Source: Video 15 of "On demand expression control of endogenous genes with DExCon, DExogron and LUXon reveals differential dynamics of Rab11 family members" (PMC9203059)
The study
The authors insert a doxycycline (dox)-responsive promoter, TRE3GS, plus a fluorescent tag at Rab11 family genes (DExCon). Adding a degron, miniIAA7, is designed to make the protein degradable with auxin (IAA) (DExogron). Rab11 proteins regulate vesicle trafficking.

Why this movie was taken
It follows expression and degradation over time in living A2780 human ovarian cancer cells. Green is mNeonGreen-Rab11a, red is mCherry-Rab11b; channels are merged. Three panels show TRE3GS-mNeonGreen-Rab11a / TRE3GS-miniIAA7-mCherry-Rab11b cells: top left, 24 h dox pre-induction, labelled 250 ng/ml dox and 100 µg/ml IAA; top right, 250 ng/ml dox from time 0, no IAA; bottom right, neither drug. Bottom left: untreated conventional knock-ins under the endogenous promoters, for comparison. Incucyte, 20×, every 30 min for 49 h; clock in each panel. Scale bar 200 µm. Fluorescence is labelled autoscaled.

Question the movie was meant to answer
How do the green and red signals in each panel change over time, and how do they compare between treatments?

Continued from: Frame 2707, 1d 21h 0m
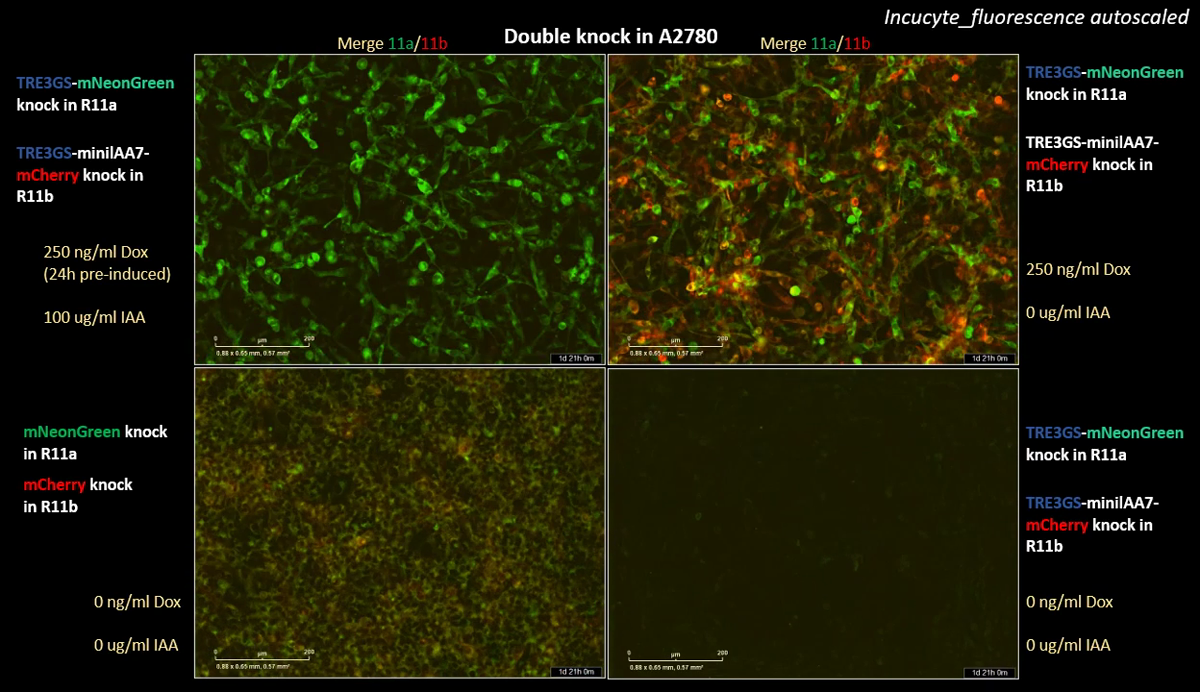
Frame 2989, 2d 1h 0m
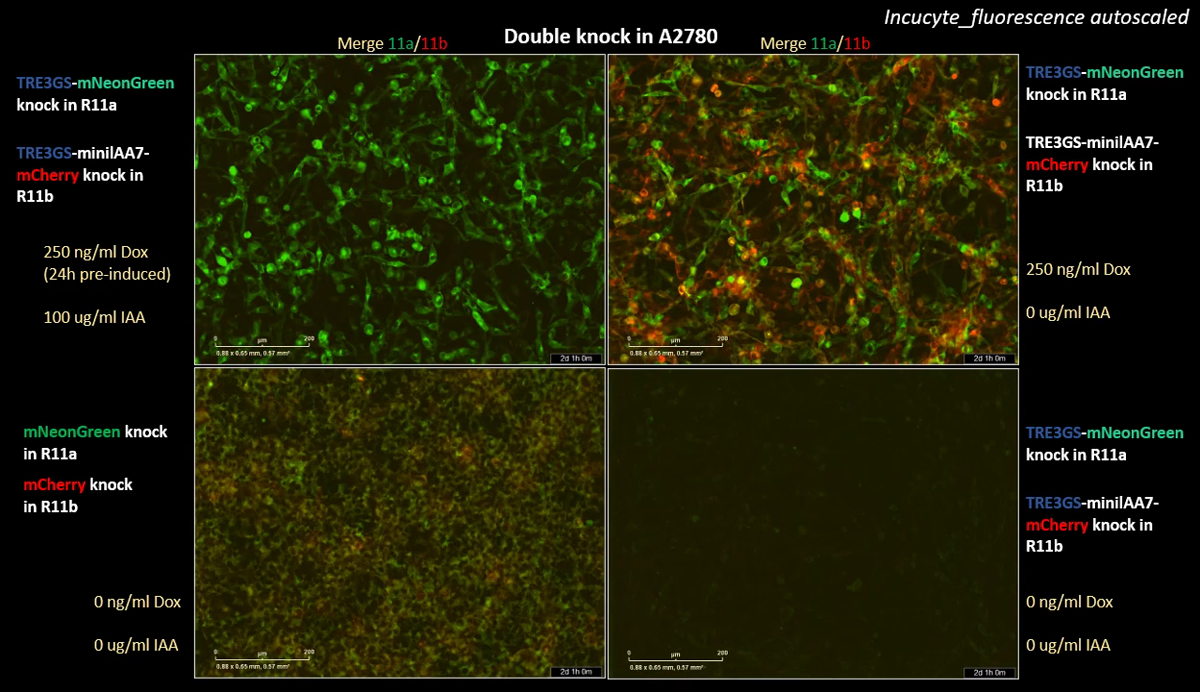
The two dox-treated populations end the movie in opposite Rab11b states. Without auxin, Rab11a-rich, Rab11b-rich and mixed cells still intermingle at 49 h, and Rab11b eases down by about 5–10% above background over these 4 h while Rab11a is nearly flat, so loss and dilution of Rab11b now slightly exceed synthesis. The locus-specific imbalance outlasts repeated migration and reshaping. The dense cluster bright for both tags stays together. The long-rounded, Rab11a-rich cell near it remains compact, now for about 15 h, which makes normal mitosis very unlikely. The second has been round for about 13 h, and its elongated Rab11a-rich neighbour shortens by about 47 h, so that they end as two bright bodies side by side; they are two cells, not daughters.

Under auxin, Rab11b has not recovered since its clearance at about 11 h, with only a few faint mCherry bodies left, while Rab11a persists in cells that still elongate, round up and form shifting strands. Continued destruction of newly made Rab11b remains the likeliest explanation.

Uninduced cells stay nearly dark apart from a few faint ones, so TRE3GS remains tightly off. Endogenous-promoter cells retain both tags, with mCherry higher relative to mNeonGreen than early on.

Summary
TRE3GS puts tagged Rab11a and Rab11b under dox control, and the miniIAA7 degron should let auxin send only Rab11b to the proteasome. At 0 h, pre-induced cells held both proteins in uneven mixtures. Under auxin, Rab11b halved in about 2 h, fell to roughly 15% by 6 h and to about 5% by 11 h. Only a few faint mCherry bodies remained to 49 h, while Rab11a roughly doubled over the field between about 13 and 25 h. That gain shows that dox-driven synthesis continued, so new Rab11b was probably destroyed as it was made. In a sister line given the same drugs, mCherry-Rab11b without the degron was not lost, so bleaching or auxin alone cannot explain it.

In newly induced cells, Rab11a appeared faintly at about 2 h and in many cells by 4–6 h. Rab11b emerged at 7–9 h, was obvious by 12.5 h, reached half its maximum at about 18 h and peaked near 32 h. Rab11a levelled off at about 26 h. Both then eased down by some 15–20% above background by 49 h.

Uninduced cells stayed nearly dark. Endogenous-promoter cells kept both tags; their brightest cells dimmed as they spread and crowded, and mCherry rose relative to mNeonGreen.

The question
The movie answers the direction and timing clearly, but the amounts only partly. With dox and auxin, mCherry-Rab11b disappears from nearly all cells while mNeonGreen-Rab11a remains and rises (0, 2, 6, 11 and 25 h). With dox alone, Rab11a rises first and Rab11b follows (2–6 h, then 7–32 h), and both remain at 49 h. Without dox, both stay near background apart from a few faint cells. Endogenous-promoter cells show both tags throughout, more evenly from cell to cell. The background stays constant in every panel, so the display was apparently not rescaled frame by frame and trends within a panel look reliable. Comparing amounts between panels is less safe, and field totals also include changes in cell number. Pre-induced cells kept in dox without auxin are not shown, so newly induced cells are the nearest control.

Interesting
1. Neighbouring cells keep different Rab11a/Rab11b balances despite sharing the same dox, in both inductions. Chromatin state, tagged-allele number or turnover could set this. I am confident of the mosaic, not its cause. Sorting Rab11a-rich and Rab11b-rich cells, genotyping their alleles and tracking their descendants would test whether the bias is inherited.

2. Rab11b appears about 5–6 h after Rab11a from the same promoter type. Sister movies show the same mCherry lag without a degron, and mNeonGreen-Rab11b ahead of mCherry-Rab11b, so the delay mostly follows the tag. mCherry is about six times dimmer than mNeonGreen (PMC7001971), which makes weaker detection likely. The lag is clear and the role of the tag fairly clear; whether the proteins themselves also accumulate differently is open. Measuring both mRNAs and blotting both proteins over the first 12 h would settle it.

3. Cells with almost no Rab11b still migrate, extend processes and probably divide: at 30.5–31 h one round cell became two, each with about half its Rab11a. Rab11a may compensate, or residual Rab11b may suffice. Confidence is high for movement, moderate for division, low for compensation. Depleting Rab11a as well, checking residual Rab11b by blot, and measuring cargo recycling and cytokinesis would test this.

